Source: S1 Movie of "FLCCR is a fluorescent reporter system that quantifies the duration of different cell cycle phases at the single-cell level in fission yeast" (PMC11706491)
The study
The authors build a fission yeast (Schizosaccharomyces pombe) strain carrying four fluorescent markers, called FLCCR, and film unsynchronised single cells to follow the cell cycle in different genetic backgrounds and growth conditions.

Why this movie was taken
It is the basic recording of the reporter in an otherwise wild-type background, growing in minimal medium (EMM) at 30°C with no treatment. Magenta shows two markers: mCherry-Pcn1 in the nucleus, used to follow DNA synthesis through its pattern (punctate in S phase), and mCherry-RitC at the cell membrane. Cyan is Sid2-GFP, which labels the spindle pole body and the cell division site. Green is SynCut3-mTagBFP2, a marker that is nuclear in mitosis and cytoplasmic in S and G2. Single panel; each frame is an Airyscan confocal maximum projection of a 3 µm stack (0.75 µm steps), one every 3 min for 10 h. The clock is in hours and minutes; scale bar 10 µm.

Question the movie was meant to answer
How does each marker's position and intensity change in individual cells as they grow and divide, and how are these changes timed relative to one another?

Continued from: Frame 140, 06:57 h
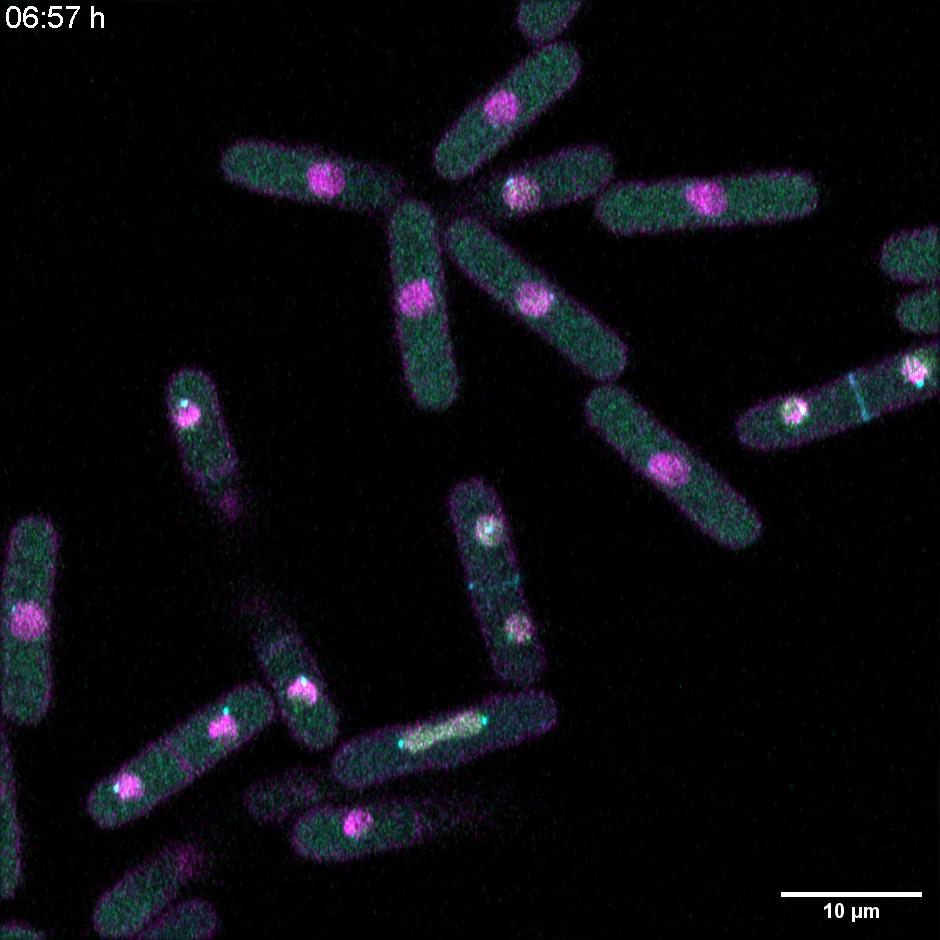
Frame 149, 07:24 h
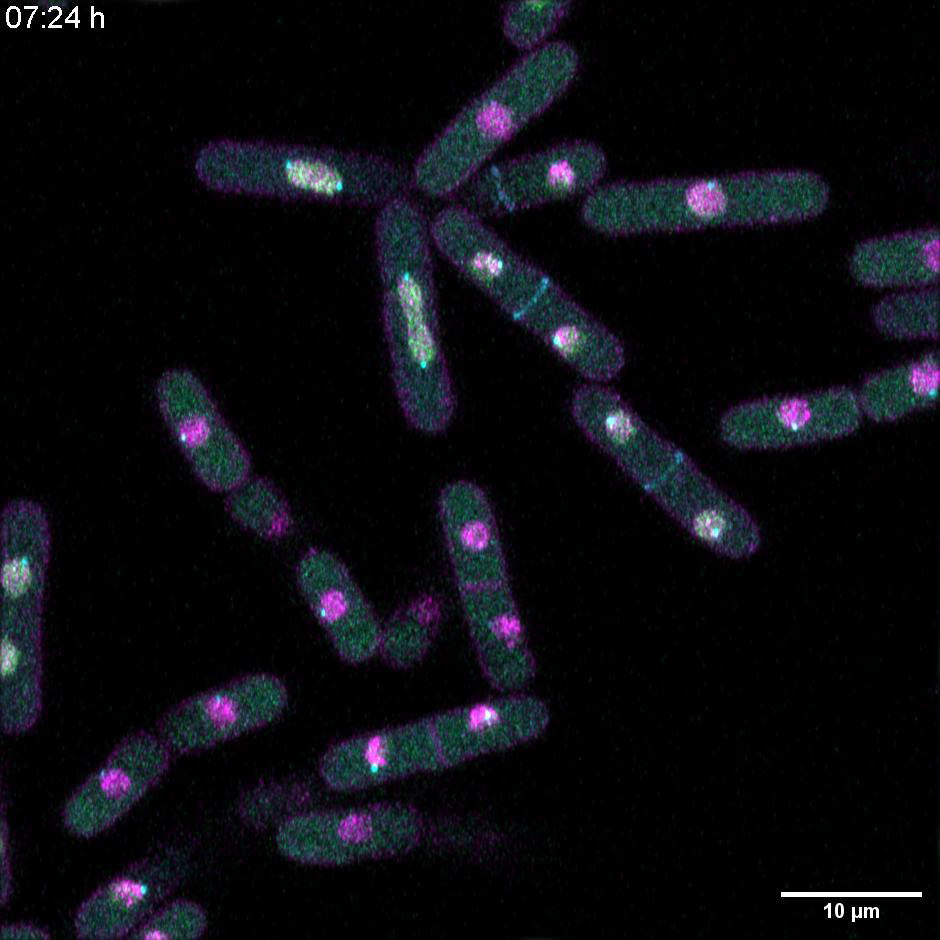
The mitotic wave now runs through most of the upper cells while the lower family finishes dividing. In the central diagonal cell, SynCut3 is strongly nuclear by 07:06, reporting active Cdk1. Its nucleus elongates by 07:12 and splits by 07:15, and Sid2 marks the middle by 07:24 with some SynCut3 still nuclear. The cell below it follows one frame behind. Two more turn SynCut3-positive around 07:12–07:15 and are now in anaphase, with Sid2 poles about 4 and 6 µm apart. Two longer-lagging upper cells keep mostly cytoplasmic SynCut3, so entry is spread over at least half an hour.

In the lower cell that was in anaphase, Sid2 appears by 07:06 and gives way to a RitC-marked partition by 07:24, with Pcn1 clumped in both nuclei. The leader's daughters part by 07:06. Other sisters bend sharply apart between 07:15 and 07:24, as expected when septum digestion lets turgor push the new ends outward. Their Pcn1 remains patchy, consistent with S phase outlasting separation.

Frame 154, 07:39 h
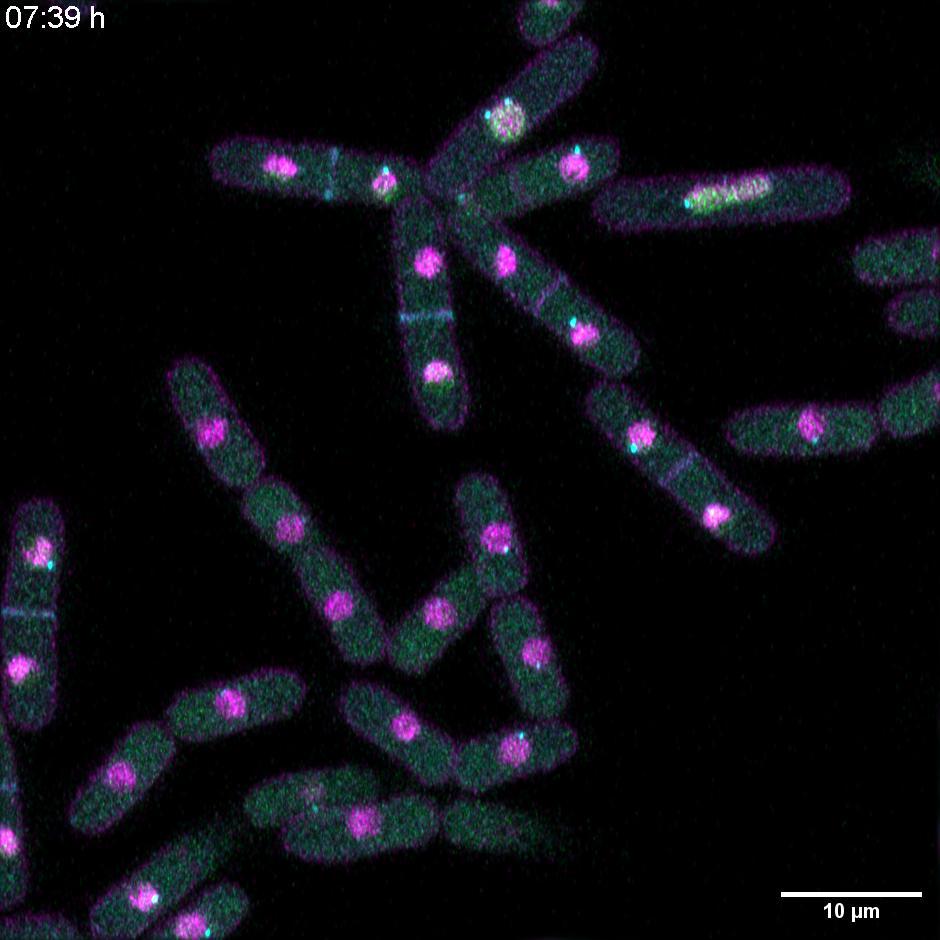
The two lagging cells of the central upper group now enter mitosis, stretching entry in this group to about 40 minutes. In the horizontal cell on the right, about 18 µm long, SynCut3 enters the nucleus by 07:27 as Cdk1 activates. The nucleus is slightly elongated at 07:36 and roughly 6 µm long by 07:39, so slow preparation is followed by fast anaphase. The diagonal cell follows by 07:33–07:36, with two Sid2 poles beside a still-round nucleus.

The two cells that were in anaphase separate their nuclei by 07:27 and gain Sid2 bands by 07:30–07:33. As SynCut3 leaves, its remnant in some nuclei lies beside the bright Pcn1, perhaps in the nucleolar region. In the central diagonal cell, a RitC partition replaces Sid2.

One lower pair stays straight with a visible partition until 07:36, then bends apart by 07:39: septum digestion is gradual but its release abrupt, as expected under turgor. Other tilted daughters mainly return to focus.

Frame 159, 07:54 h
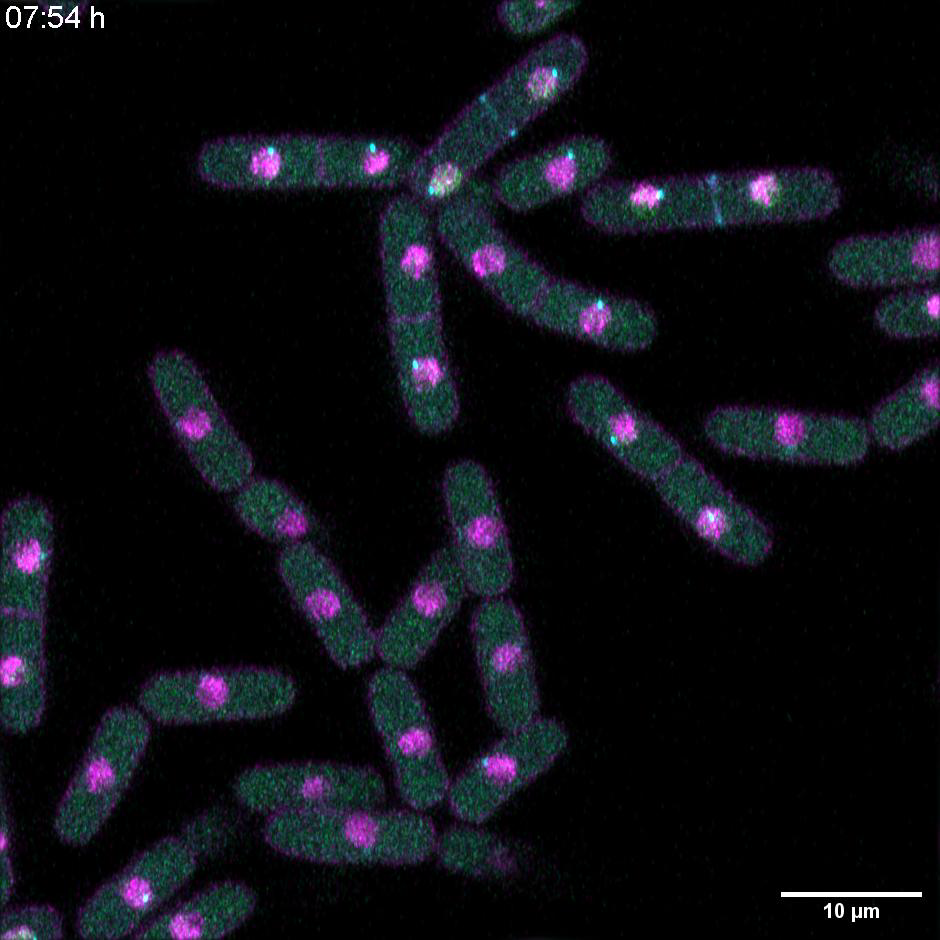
The last cells of the central upper group now complete anaphase, and the horizontal one shows what follows spindle elongation. Its nuclei move from about 7.5 to 10 µm apart between 07:42 and 07:45, then fall back to about 8.5 µm by 07:48, while the Sid2 pole on the left nucleus switches from the tip side to the side facing the division site. That recoil probably marks spindle disassembly, after which cytoplasmic microtubules pull the poles inward. Sid2 is faint at the middle at 07:45 and clear by 07:48; SynCut3 is largely out of the nuclei by 07:54, as expected when Cdk1 activity falls. The neighbouring diagonal cell lags about 9 minutes: dumbbell at 07:48, nuclei apart at 07:51, and now Sid2 on both flanks of the cell, like a ring seen edge-on, with SynCut3 still partly nuclear.

In the vertical and left-hand cells, RitC-marked partitions replace Sid2 by 07:48–07:51. The central diagonal pair stays straight through 07:51, then bends by 07:54, at least 15 minutes after its partition appeared, again pointing to slow septum digestion followed by abrupt release.

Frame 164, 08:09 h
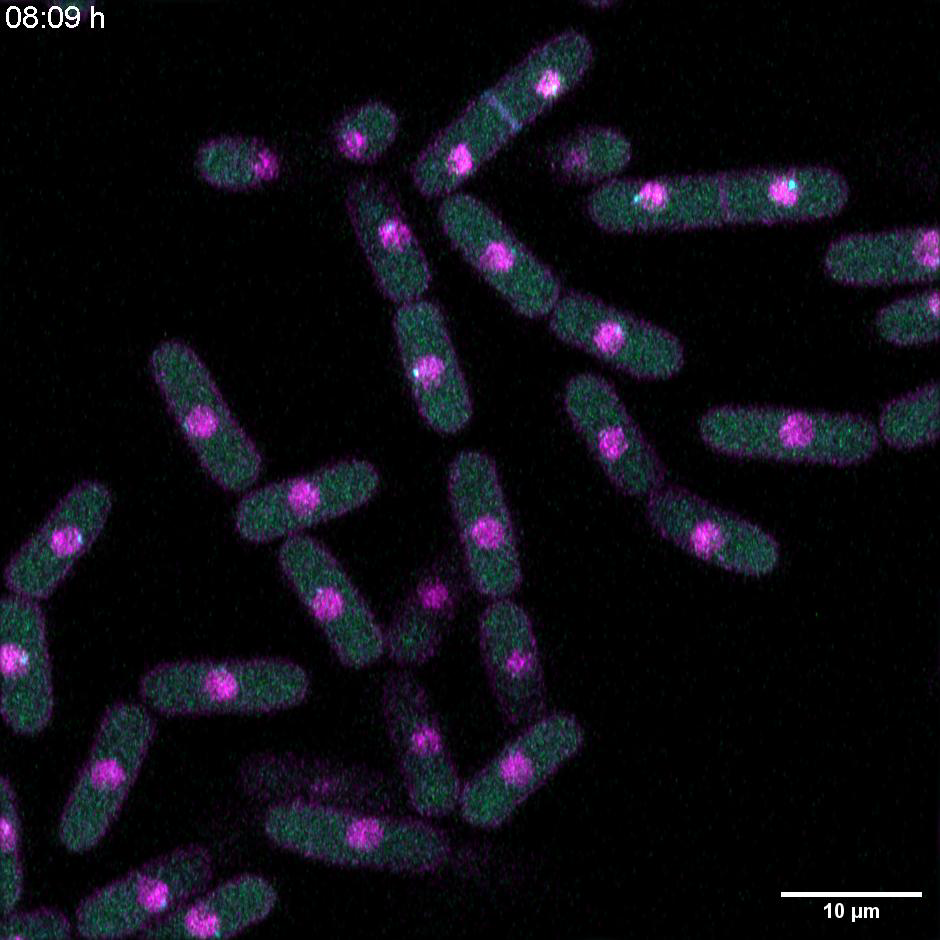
Septation finishes the divisions of the central upper cells: no further nuclei gain SynCut3 in this interval, and the last dividing cells of that group change from ring to partition. In the top diagonal cell, Sid2 goes from two flanking spots at 07:54 to a nearly continuous, brighter line at 07:57–08:03, as expected when it accumulates on the ring and ingrowing membrane. The line is fading and mixed with RitC by 08:09. A SynCut3 remnant beside Pcn1 in its lower nucleus lasts until about 08:06, so full clearance trails Sid2's arrival by over ten minutes. Its horizontal neighbour is ahead, with a RitC partition by 08:03 and clumped Pcn1.

The left-hand upper pair bends apart and the vertical pair parts by 08:03, roughly 12–15 minutes after their partitions appeared, repeating slow digestion followed by quick release. Several daughters then tilt out of the imaged volume.

The central diagonal newborns' Sid2 pole spots weaken. Older lower cells have round, fairly even nuclei and are lengthening (one from about 11 to 12 µm), consistent with G2 growth.

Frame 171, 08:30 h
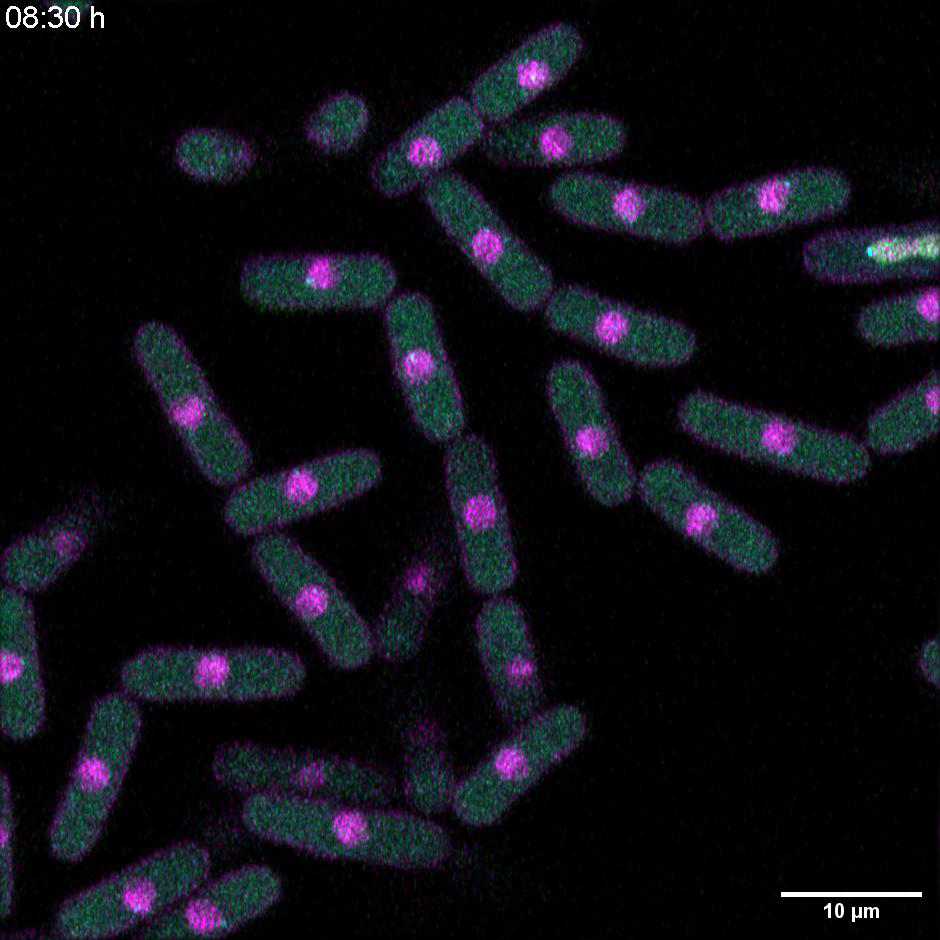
One more cell, at the right edge above the central right-hand cells, now goes through mitotic entry, so the upper cells' entries are spread more widely than the central group alone suggests; this cell's lineage cannot be confirmed. SynCut3 is entering its nucleus by 08:18, while its cytoplasm dims, again suggesting import as Cdk1 activates. The nucleus stays compact through 08:27, then stretches at least 5 µm by 08:30 behind a Sid2 pole advancing toward the cell tip, as expected of anaphase spindle elongation inside an intact envelope.

Elsewhere, cytokinesis finishes. The horizontal upper pair bends apart by 08:15 and the top diagonal pair by 08:27, each roughly 12–15 minutes after its partition appeared, repeating the delayed release. Sid2 at the newborns' poles weakens unevenly, with flicker from focus, and their Pcn1 becomes rounder and more even, consistent with S phase ending. Older cells keep lengthening with cytoplasmic SynCut3 (one lower cell from about 12 to 13 µm), as expected in G2.

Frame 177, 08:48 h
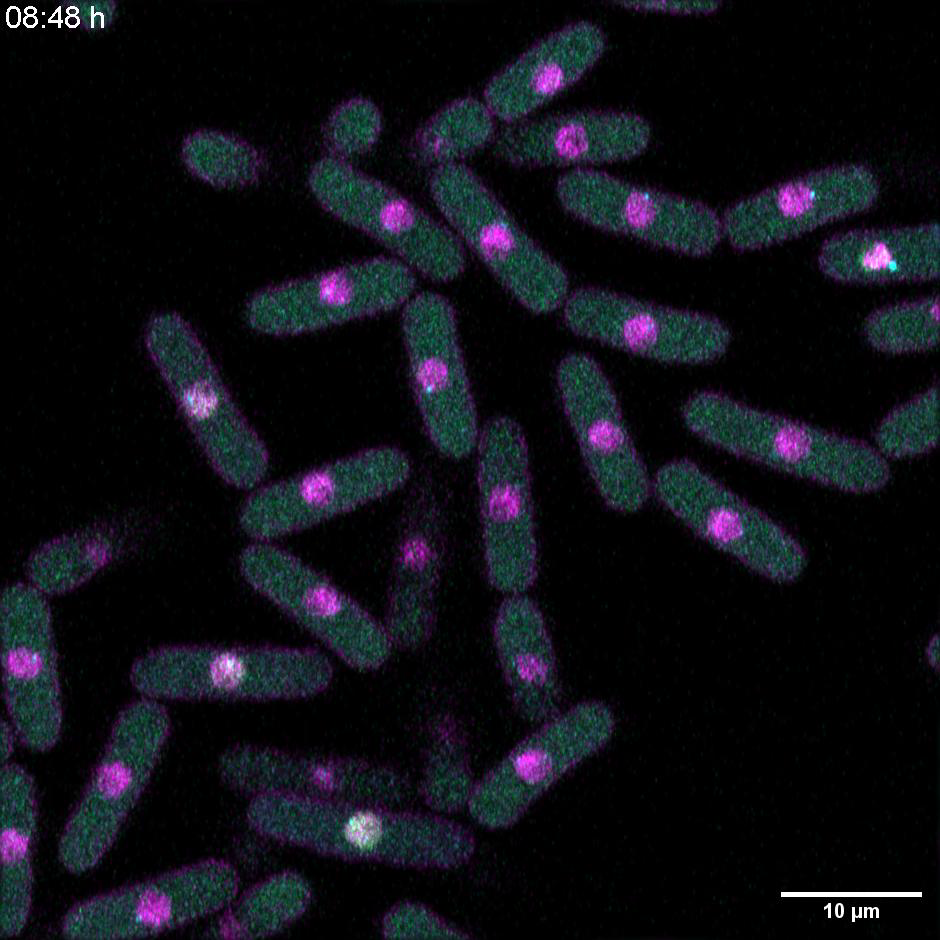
The lower family starts another round of mitosis while most of the upper cells remain in G2. SynCut3 begins entering the nuclei of the left diagonal cell and the lowest horizontal cell at about 08:42, and that of the horizontal cell above by 08:45–08:48. Their cytoplasm dims as the nuclei brighten, repeating the import seen as Cdk1 activates. All three nuclei are still round, so this is probably early mitosis. Entry comes roughly 2½ h after this family's previous wave and at about 14–16 µm; an upper right-hand cell of about 15 µm remains in G2, again showing that length alone does not decide.

The right-edge cell leaves anaphase by 08:33, with a compact nucleus, and Sid2 appears near its probable division site at about 08:36. Its pole now faces that site, repeating the post-anaphase switch. SynCut3 has refilled much of the cytoplasm, but some still overlaps the bright, condensed Pcn1, so clearance again trails Sid2's arrival by over ten minutes.

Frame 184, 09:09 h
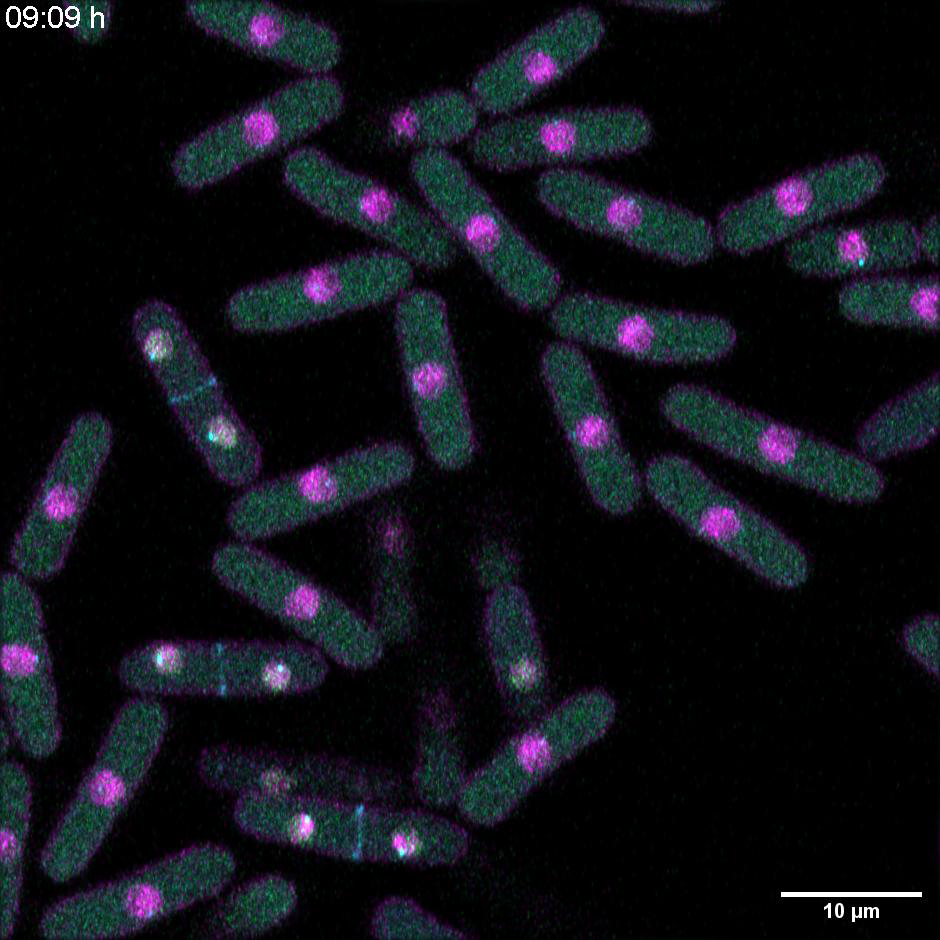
The three lower-family cells complete anaphase and begin septation signalling within one frame or so of each other. SynCut3 fills still-round nuclei through 08:51, as expected while mitotic Cdk1 is active. Paired Sid2 poles flank the two horizontal cells' nuclei by 08:54. The lowest cell's nuclei are apart by 09:00, while the other two cells' are still elongated and split by 09:03. In the horizontal cell above it, the sister nuclei move from about 6 to 8.5 µm apart between 09:03 and 09:06, then fall back to about 7.5 µm as the Sid2 poles leave the tip-facing sides. This repeats the recoil probably caused by spindle disassembly.

Sid2 marks both horizontal cells' division sites by 09:06 and all three by 09:09, about 20–27 minutes after SynCut3 entry and again before SynCut3 has fully left.

Two more lower cells show nuclear SynCut3, one tilted (from 09:03) and one nearly vertical (at 09:09), so the wave is spreading. The right-edge cell now has a boundary between daughters, one retaining a Sid2 pole spot. Most upper cells remain in G2.

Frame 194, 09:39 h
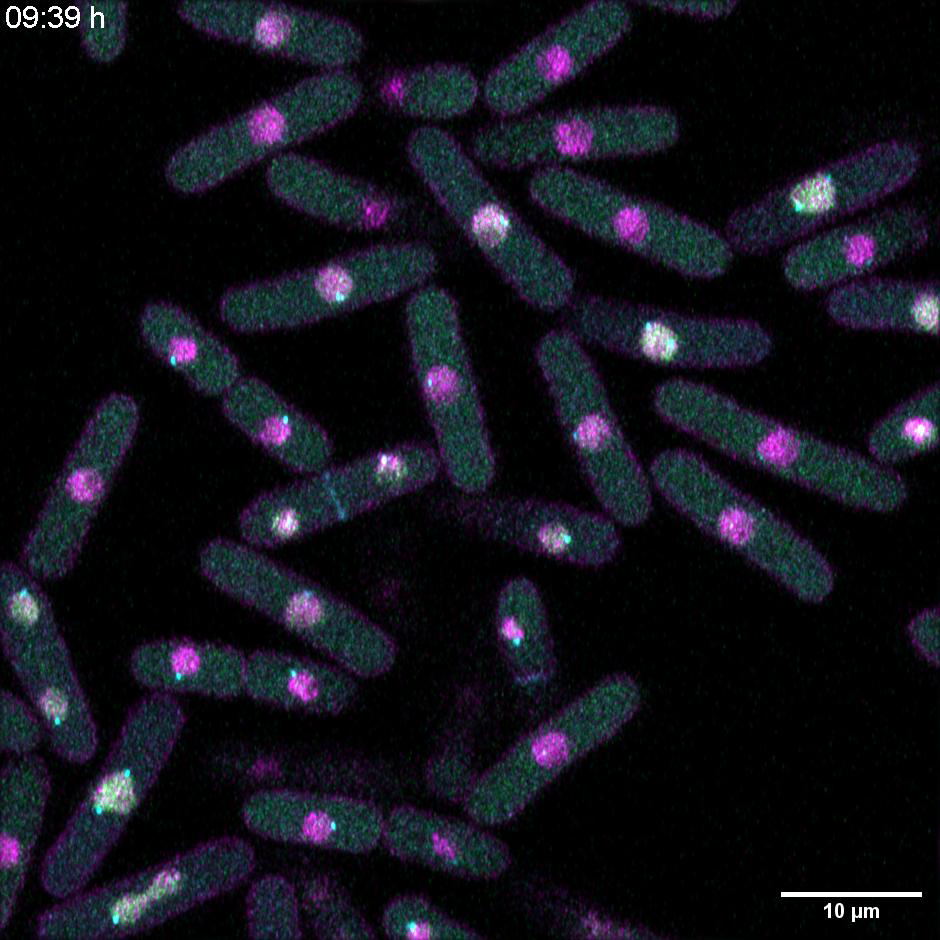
Mitosis now sweeps through more of the lower cells and reaches the upper ones. Upper nuclei begin importing SynCut3 at about 09:30, led by the upper right-hand cell; by 09:39 several more report Cdk1 activation. That is roughly 45–50 minutes after the lower family's first entry, close to the previous wave's lag, consistent with a partly inherited offset. It is only partial: a far-left lower cell imports SynCut3 at about 09:30, some 40 minutes after its sister did. Neighbours of similar or greater length still have cytoplasmic SynCut3.

In the central lower diagonal cell, SynCut3 starts entering the nucleus by 09:15. The nucleus has split by 09:30, and the sisters move from about 5 to 8 µm apart in the next 3 minutes, consistent with anaphase spindle elongation. Sid2 crosses the middle by 09:39, again before SynCut3 has fully left. Another lower cell has reached the dumbbell stage.

The three earlier dividers exchange Sid2 bands for RitC partitions by about 09:24. The upper two pairs remain straight at 09:33 and bend apart by 09:39, repeating the delayed release. Their newborns keep bright Sid2 poles and compact, patchy Pcn1, consistent with S phase.

